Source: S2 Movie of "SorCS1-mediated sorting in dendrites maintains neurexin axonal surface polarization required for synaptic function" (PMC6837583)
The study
The authors ask how cultured cortical neurons distribute the synaptic adhesion molecule neurexin-1α (Nrxn1α) between axon and dendrites, and what the sorting receptor SorCS1 does in this.

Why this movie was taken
It follows newly made Nrxn1α after synchronised release from the endoplasmic reticulum (ER), using the RUSH system. A living wild-type rat cortical neuron, 9 days in vitro, co-expresses an ER hook (streptavidin-KDEL) and SBP-EGFP-Nrxn1α; adding biotin frees the reporter from the hook. This cell had been in biotin for 22 min when recording began; other cells were filmed at a later time. Single panel, inverted grayscale: darker means more EGFP-Nrxn1α. The axon was identified by live staining for Neurofascin, an axon initial segment marker (not shown as a colour here), and is labelled "Axon" in the first frame. Spinning-disk confocal, 60x objective, room temperature; one frame per second for 120 s; clock at top left reads h:min:s from the start of recording. Scale bar 20 µm.

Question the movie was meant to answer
At this time after biotin, where in the neuron is EGFP-Nrxn1α, and do labelled structures move in the dendrites and in the axon, and in which direction?

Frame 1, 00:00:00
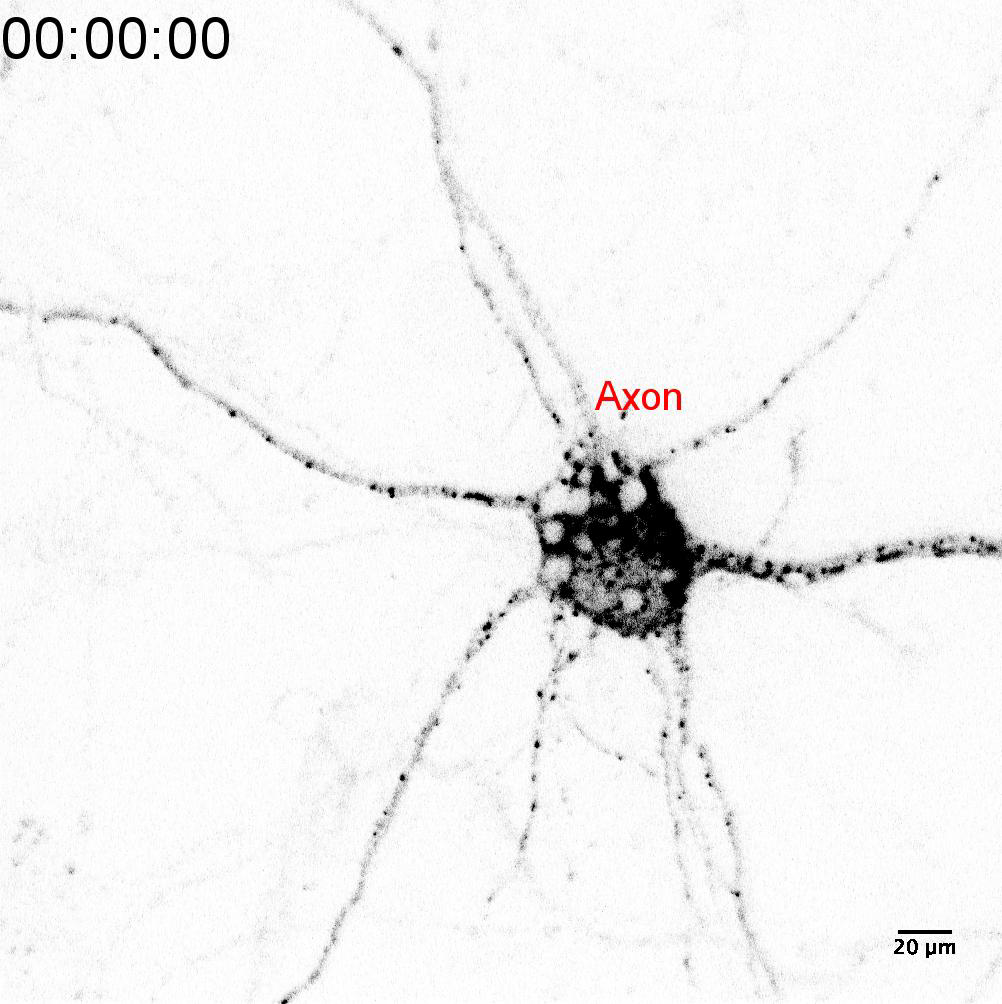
Neurexin-1α is a presynaptic adhesion protein that works mainly at the axonal surface, yet, like most membrane proteins, it is made largely in the soma. It must pass through the ER and Golgi and be packed into carriers that motors haul along microtubules. Here the streptavidin-KDEL hook held SBP-EGFP-Nrxn1α in the ER until biotin released it, so a nearly synchronous cohort can be followed. The question is whether this cohort enters the axon directly or goes to dendrites first; SorCS1, a sorting receptor, is a candidate for controlling that choice.

At 22 min, much of the reporter is still in the soma, where dense signal probably combines ER with Golgi. In other neurons, RUSH cargo leaves the Golgi about 20–30 min after biotin [PMC9894587], so export is probably just starting. Pale round spaces exclude the reporter and may be vacuoles. Puncta fill the thick dendrite beside the densest somatic signal and dot most thinner neurites. They could be post-Golgi carriers, but some may be ER-associated or local, because a sibling cell with this reporter already shows dendritic puncta before biotin. Diffuse shaft signal could be dendritic ER or plasma membrane.

The axon label rests against the smoother of two neurites that leave the soma side by side. Its wide, even shaft with few puncta flares into the soma, as an axon hillock would, so it is the likeliest axon. Its punctate partner and the thin neurite on the label's other side cannot be excluded.

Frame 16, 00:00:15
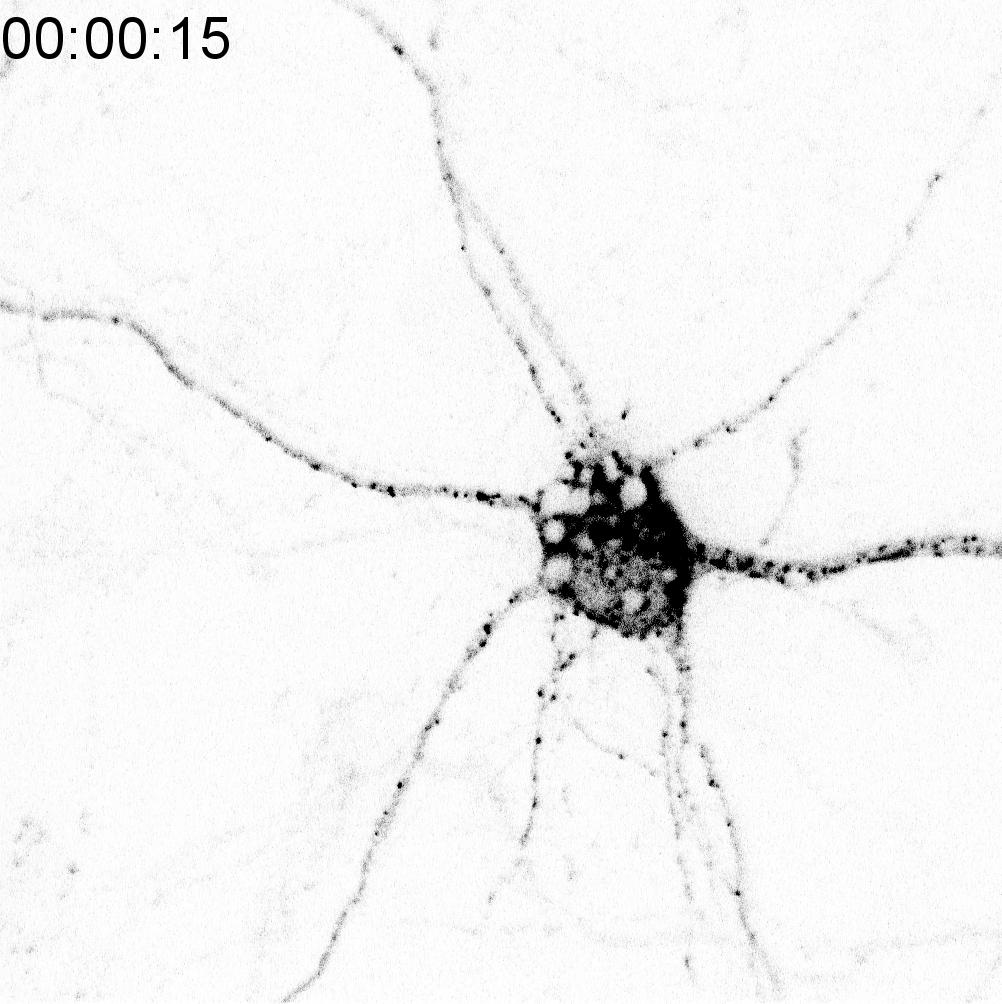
Motors are already hauling neurexin-1α carriers in several dendrites, in both directions. In the long dendrite opposite the thick one, a dense punctum runs toward the soma through almost the whole interval, passing parked puncta without moving them. This retrograde run covers about the width of the soma and is still going. A second punctum farther out makes a shorter soma-ward step. In the dendrite that descends on the same side, a punctum creeps outward and passes through a parked cluster, while near the far visible end of the thick dendrite another carrier runs away from the soma. Parked neighbours keep their places, so neither shaft drift nor focus explains these runs.

Mammalian dendrites contain microtubules of both orientations in roughly equal number [PMC5746200], so either direction could be driven by kinesin or dynein.

Near the label, a dense punctum in the punctate paired neurite starts toward the soma in the last few seconds, and a fainter one moves soma-ward in the thin neurite on the label's other side. The smooth neurite, the likeliest axon, carries no moving punctum. The somatic pool looks unchanged; 15 s is too short for export to drain it visibly.

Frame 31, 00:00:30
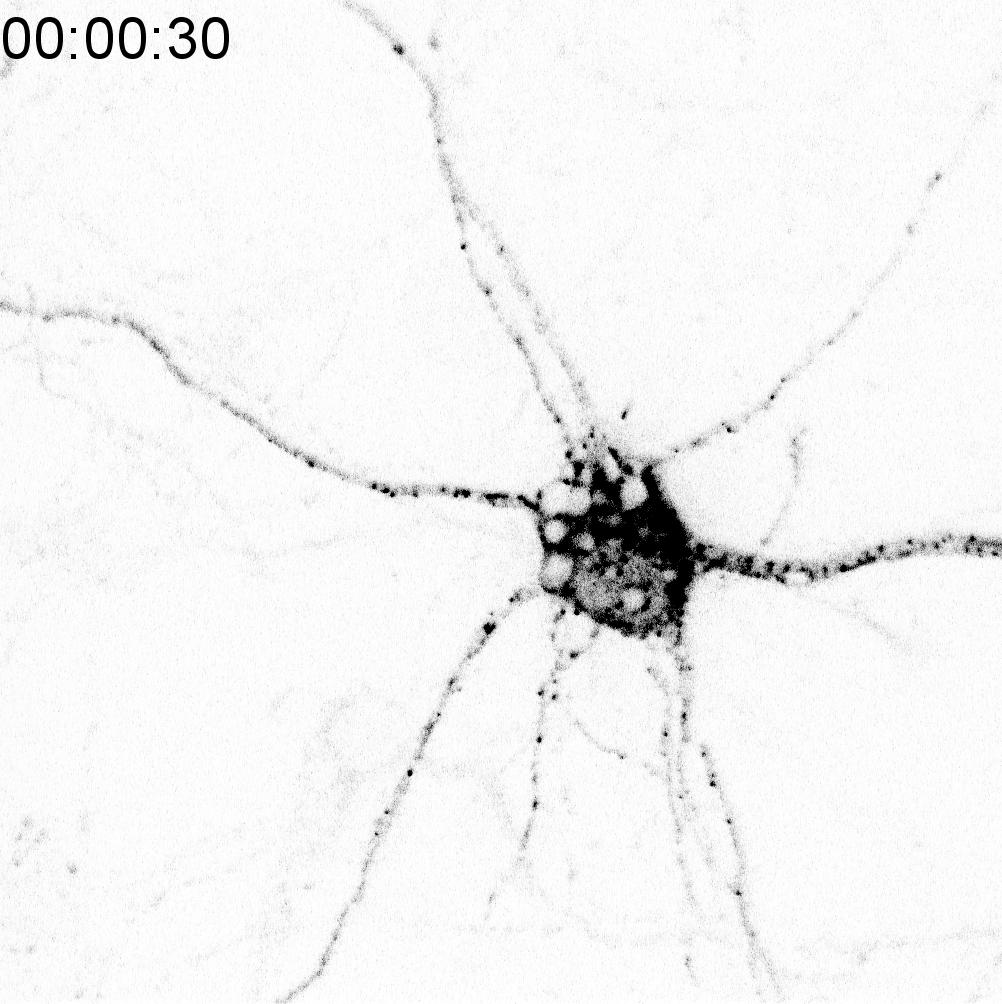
A neurexin-1α carrier completes a retrograde run into the soma along the punctate paired neurite near the label: it passes two parked puncta close to the cell body, one of which disappears as it goes by, probably carried along or merged. Traffic here is therefore toward the soma, the opposite of axonal entry.

In the long dendrite, the carrier that was running soma-ward goes on past more parked puncta and then stops, a run ending in a pause. Soon afterwards another punctum emerges from the soma and moves out along the same shaft, so newly exported or recycled cargo is entering this dendrite. The descending dendrite does the same: a carrier leaves its base and runs outward to a parked cluster, the one already moving out continues to mid-shaft and stops, and a farther punctum makes a short soma-ward step before parking. In the thick dendrite an elongated cluster breaks up and a carrier departs outward.

Immobile puncta in the same shafts argue against whole-neurite drift. They may be paused carriers or cargo held in dendritic endosomes; EGFP alone cannot distinguish these. The smooth neurite beside the label shows no moving carrier, and the somatic pool still looks nearly the same.

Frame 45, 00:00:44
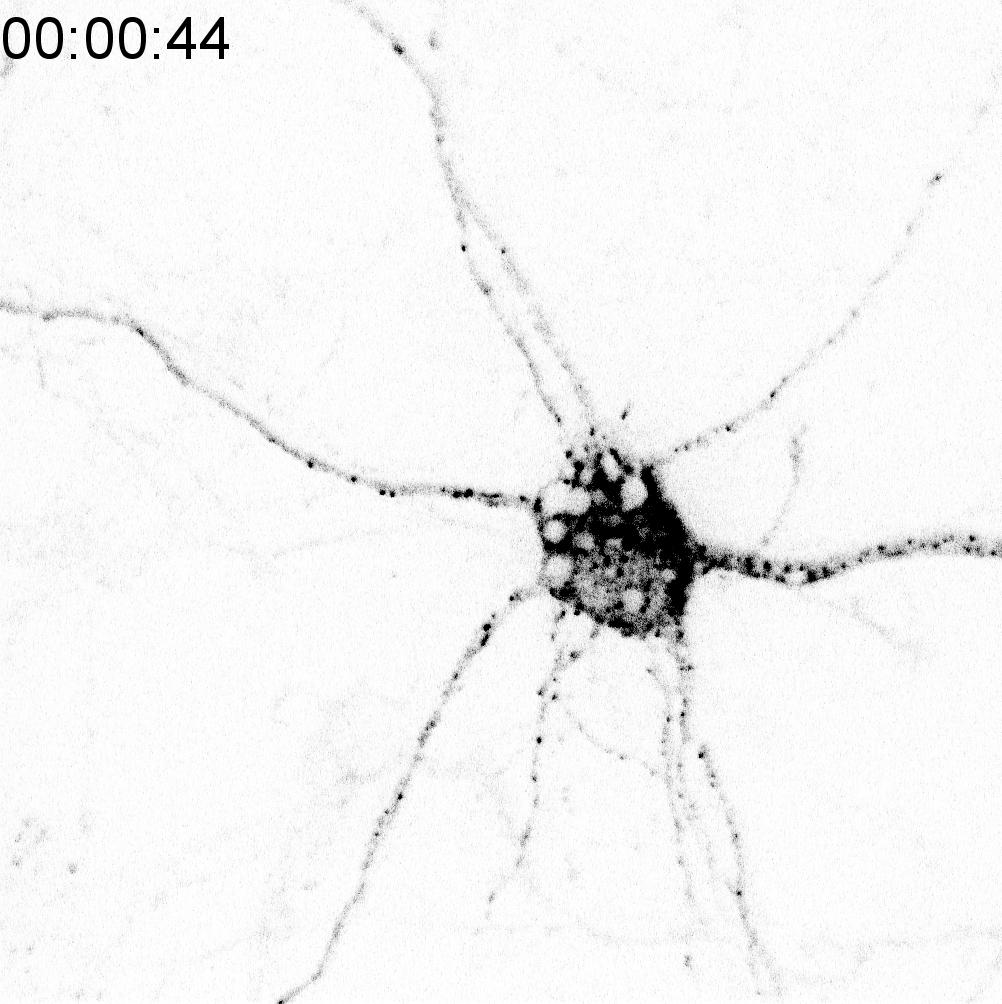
Dendritic neurexin-1α carriers move both ways over this interval, as expected if motors of opposite polarity haul them, or one motor type uses microtubules of mixed orientation. In the outermost dendrite below the thick one, a punctum makes a short retrograde run and stops at a parked neighbour, which becomes denser. In the descending dendrite, a mid-shaft punctum steps outward and parks, and the cluster near the soma resolves into two spots.

The long dendrite shows runs in both directions in one place: the carrier that left the soma runs out, meets a parked one, and a dense punctum then returns toward the soma. Either one carrier reversed or the two exchanged roles; their overlap hides which. Toward the end another punctum leaves a parked site and starts outward. In the thick dendrite one carrier runs steadily away from the soma past stationary puncta, while a broader mass shifts soma-ward.

In the thin neurite on the label's other side, a faint punctum sets off outward and passes parked ones. If that neurite were the axon this would be axonal transport, but the label fits the smooth neurite better, and there nothing moves. The somatic signal has dimmed slightly, no more than objects outside this cell, as bleaching would produce.

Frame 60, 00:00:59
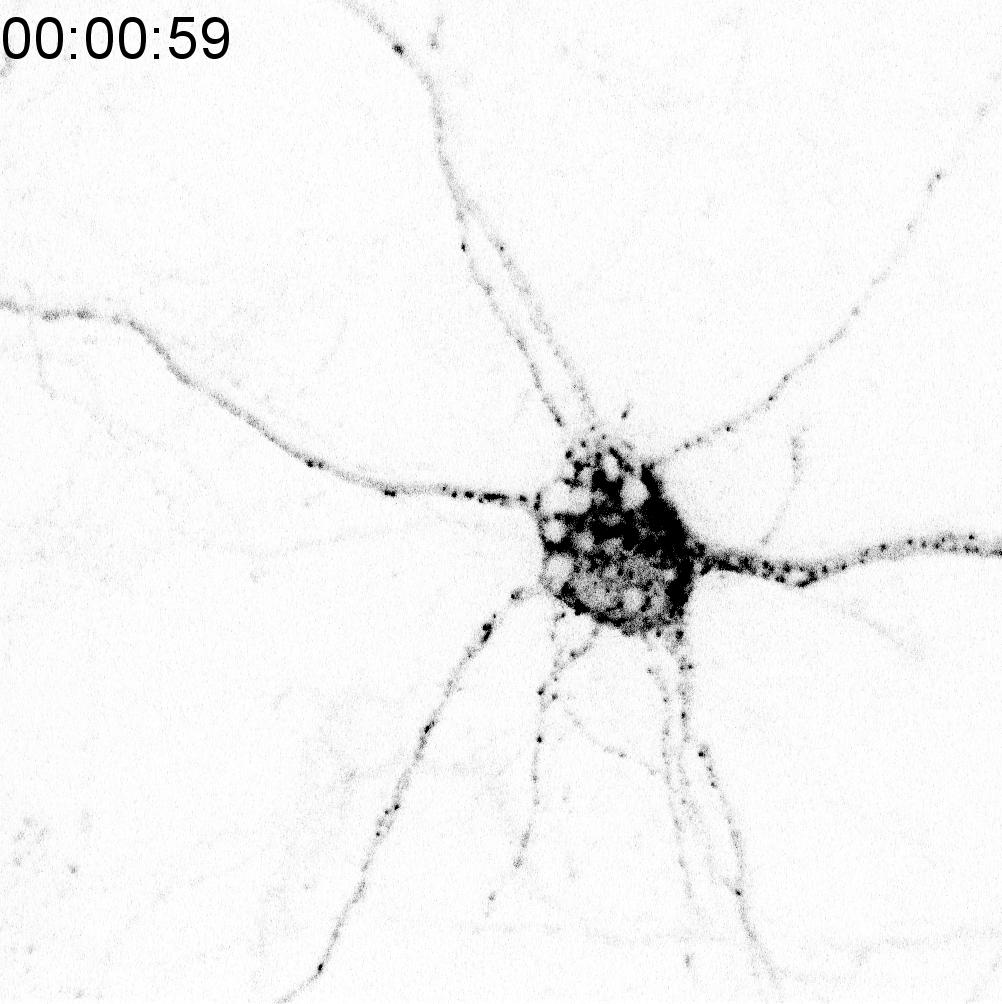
Retrograde transport brings a neurexin-1α carrier into view from the far end of the descending dendrite: it moves steadily toward the soma, then stops at a bend for the last several seconds. It is visible in successive seconds, so this is one carrier pausing, not two exchanging places. Meanwhile, in the same shaft, a carrier nearer the soma runs a long way outward and parks mid-shaft, and another steps outward to a parked pair and then reverses toward the soma. Opposite motors, or oppositely oriented microtubules, are therefore in use along one dendrite at the same time.

In the long dendrite a punctum completes an outward run and stops beside a parked one, forming a close pair; shared stopping places suggest local pause sites. Farther out, a fainter body also drifts away from the soma, while the mass near the soma shifts back toward it. In the thick dendrite a carrier runs outward the length of the visible shaft, past stationary puncta and a pale, vacuole-like space.

The faint outward carrier in the thin neurite beyond the label continues until it fades. The smooth neurite beside the label and its punctate partner show no clear run, so dendritic traffic dominates.

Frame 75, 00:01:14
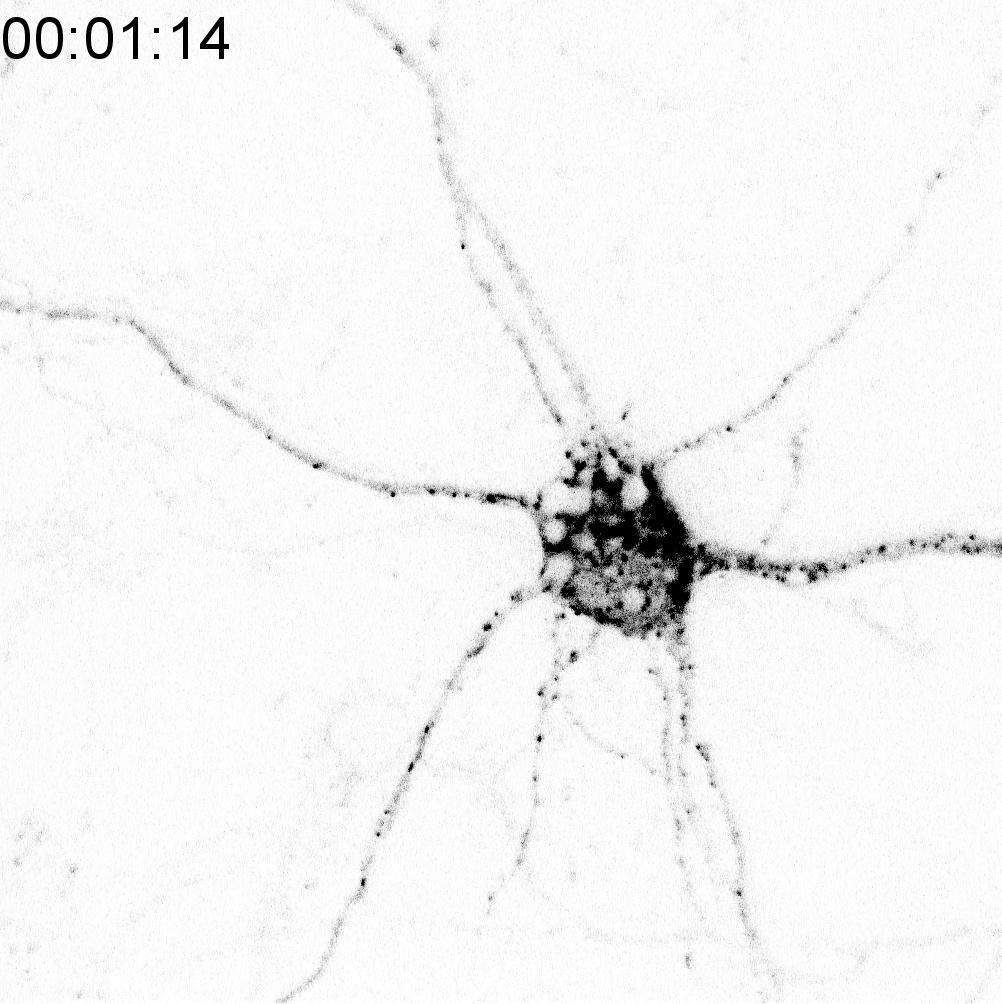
Dendritic neurexin-1α carriers continue to move in both directions, pausing between runs. In the descending dendrite, the carrier that had paused at the distal bend resumes its retrograde run and advances steadily soma-ward past the mid-shaft; its position can be followed second by second. A pause followed by a run in the same direction suggests that the motor stayed engaged or rebound the same track. A second carrier finishes a shorter soma-ward run in the first few seconds and then stays parked. Near the soma, one spot leaves the dense cluster outward, then turns round and heads back, a reversal that opposing motors on one cargo could produce.

In the long dendrite, a punctum leaves a pair nearer the soma and runs toward the cell body, while the pair farther out collapses into one spot. The thick dendrite sends one carrier outward past parked puncta and its pale, vacuole-like space.

Puncta in the paired neurites near the label hold position or fade, so axonal entry is still not seen. The somatic signal is about a tenth lower than at the start, but stationary objects outside the cell have dimmed at least as much, so bleaching is enough to explain it.

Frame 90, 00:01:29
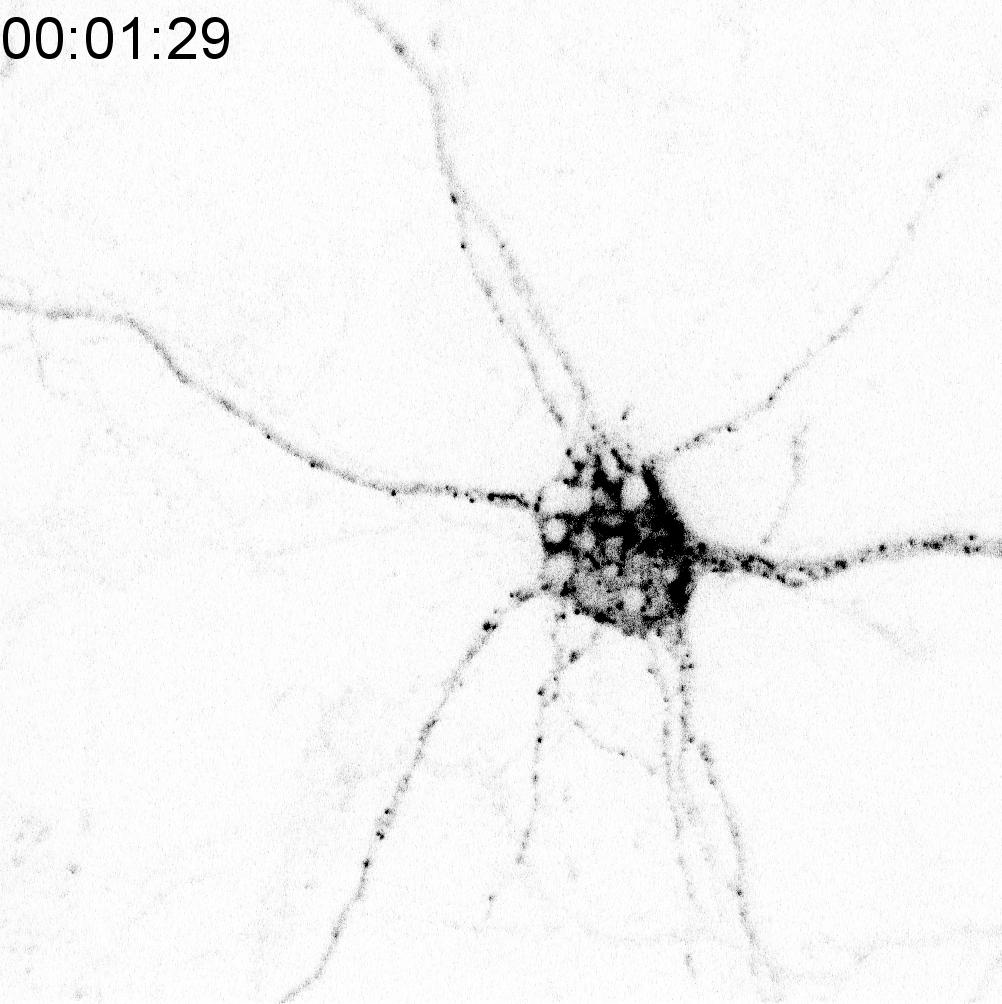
Neurexin-1α carriers pass in opposite directions within one dendrite. In the descending dendrite, a dense mid-shaft punctum holds for the first seconds, then runs outward past one parked punctum and reaches a second. At the same time, the carrier that had been coming in from the distal end stops beyond them, and a third, nearer the soma, runs soma-ward into the cluster there, with a diffuse body moving in toward the dendrite's base. Simultaneous opposite runs rule out shaft movement and fit separate tracks or motors.

In the long dendrite, a carrier finishes a soma-ward run into the row near the soma, and the elongated cluster extends toward the cell body, as gathered carriers or a tubule would. The outermost dendrite below the thick one releases a carrier that runs outward from near the soma.

Near the label, a dense punctum comes from the distal shared shaft toward the soma, then parks where the paired neurites meet, above another parked one. It approached from outside, so it is retrograde traffic, not axonal entry. In the thin neurite beyond the label, a diffuse body shifts outward, while nothing moves in the smooth neurite. The somatic signal dims gradually, as bleaching would predict.

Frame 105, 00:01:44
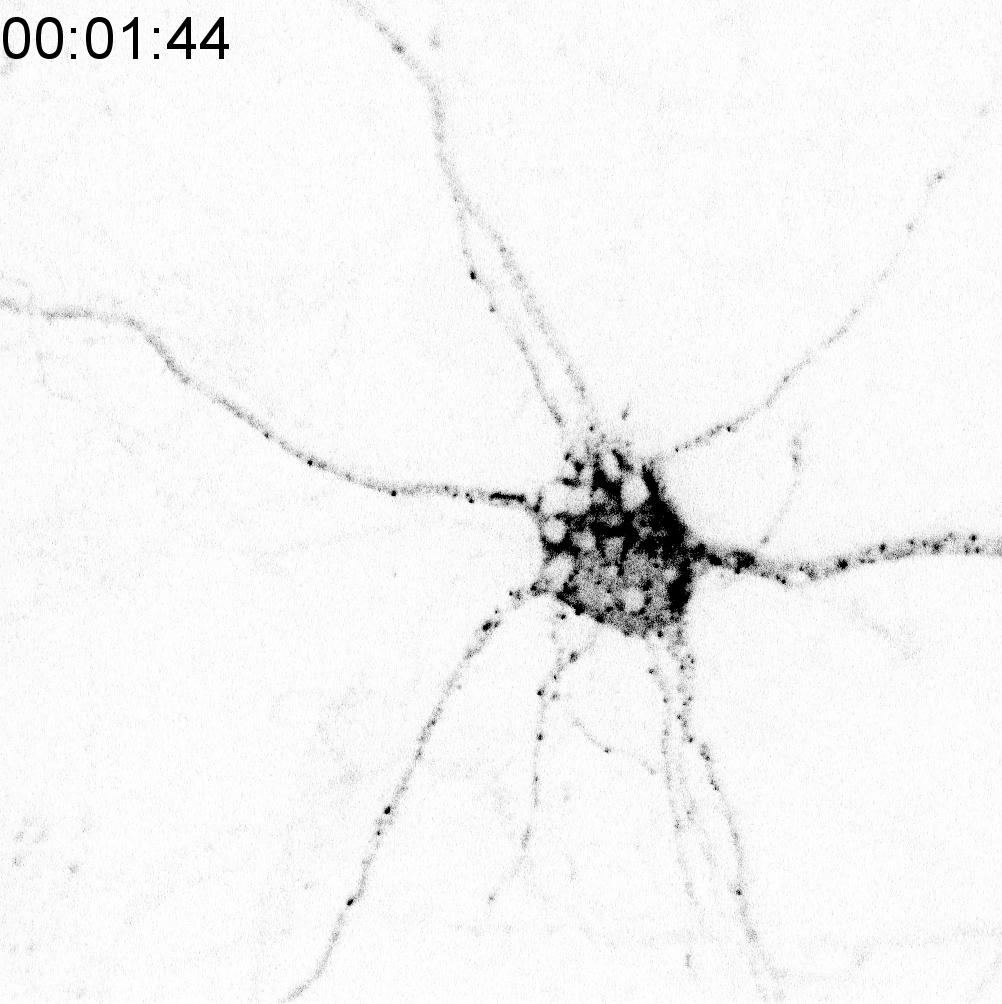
A carrier loaded with neurexin-1α resumes its run toward the soma in the punctate paired neurite near the label and joins the punctum parked there; the two then travel on together as one elongated spot before stopping again. The old site is left nearly empty, so the parked cargo was mobilised, perhaps by sharing the arriving carrier's motors or by fusing with it. This is retrograde transport, not axonal entry, and the smooth neurite alongside remains without runs.

In the descending dendrite, the outward carrier catches the one parked beyond it. They overlap briefly, then one punctum moves back toward the soma and parks beside a stationary one, while another goes on outward. They may have swapped direction or passed; the overlap hides identity. The outermost dendrite's outward run continues past parked puncta before stopping. In the thin neurite beyond the label, a parked punctum starts toward the soma.

In the thick dendrite, puncta thin out toward the bend while dense signal gathers closer to the soma around a pale space, perhaps through regrouping. The somatic signal has fallen by roughly a sixth, but bleaching accounts for this, so the movie shows no net depletion from export.

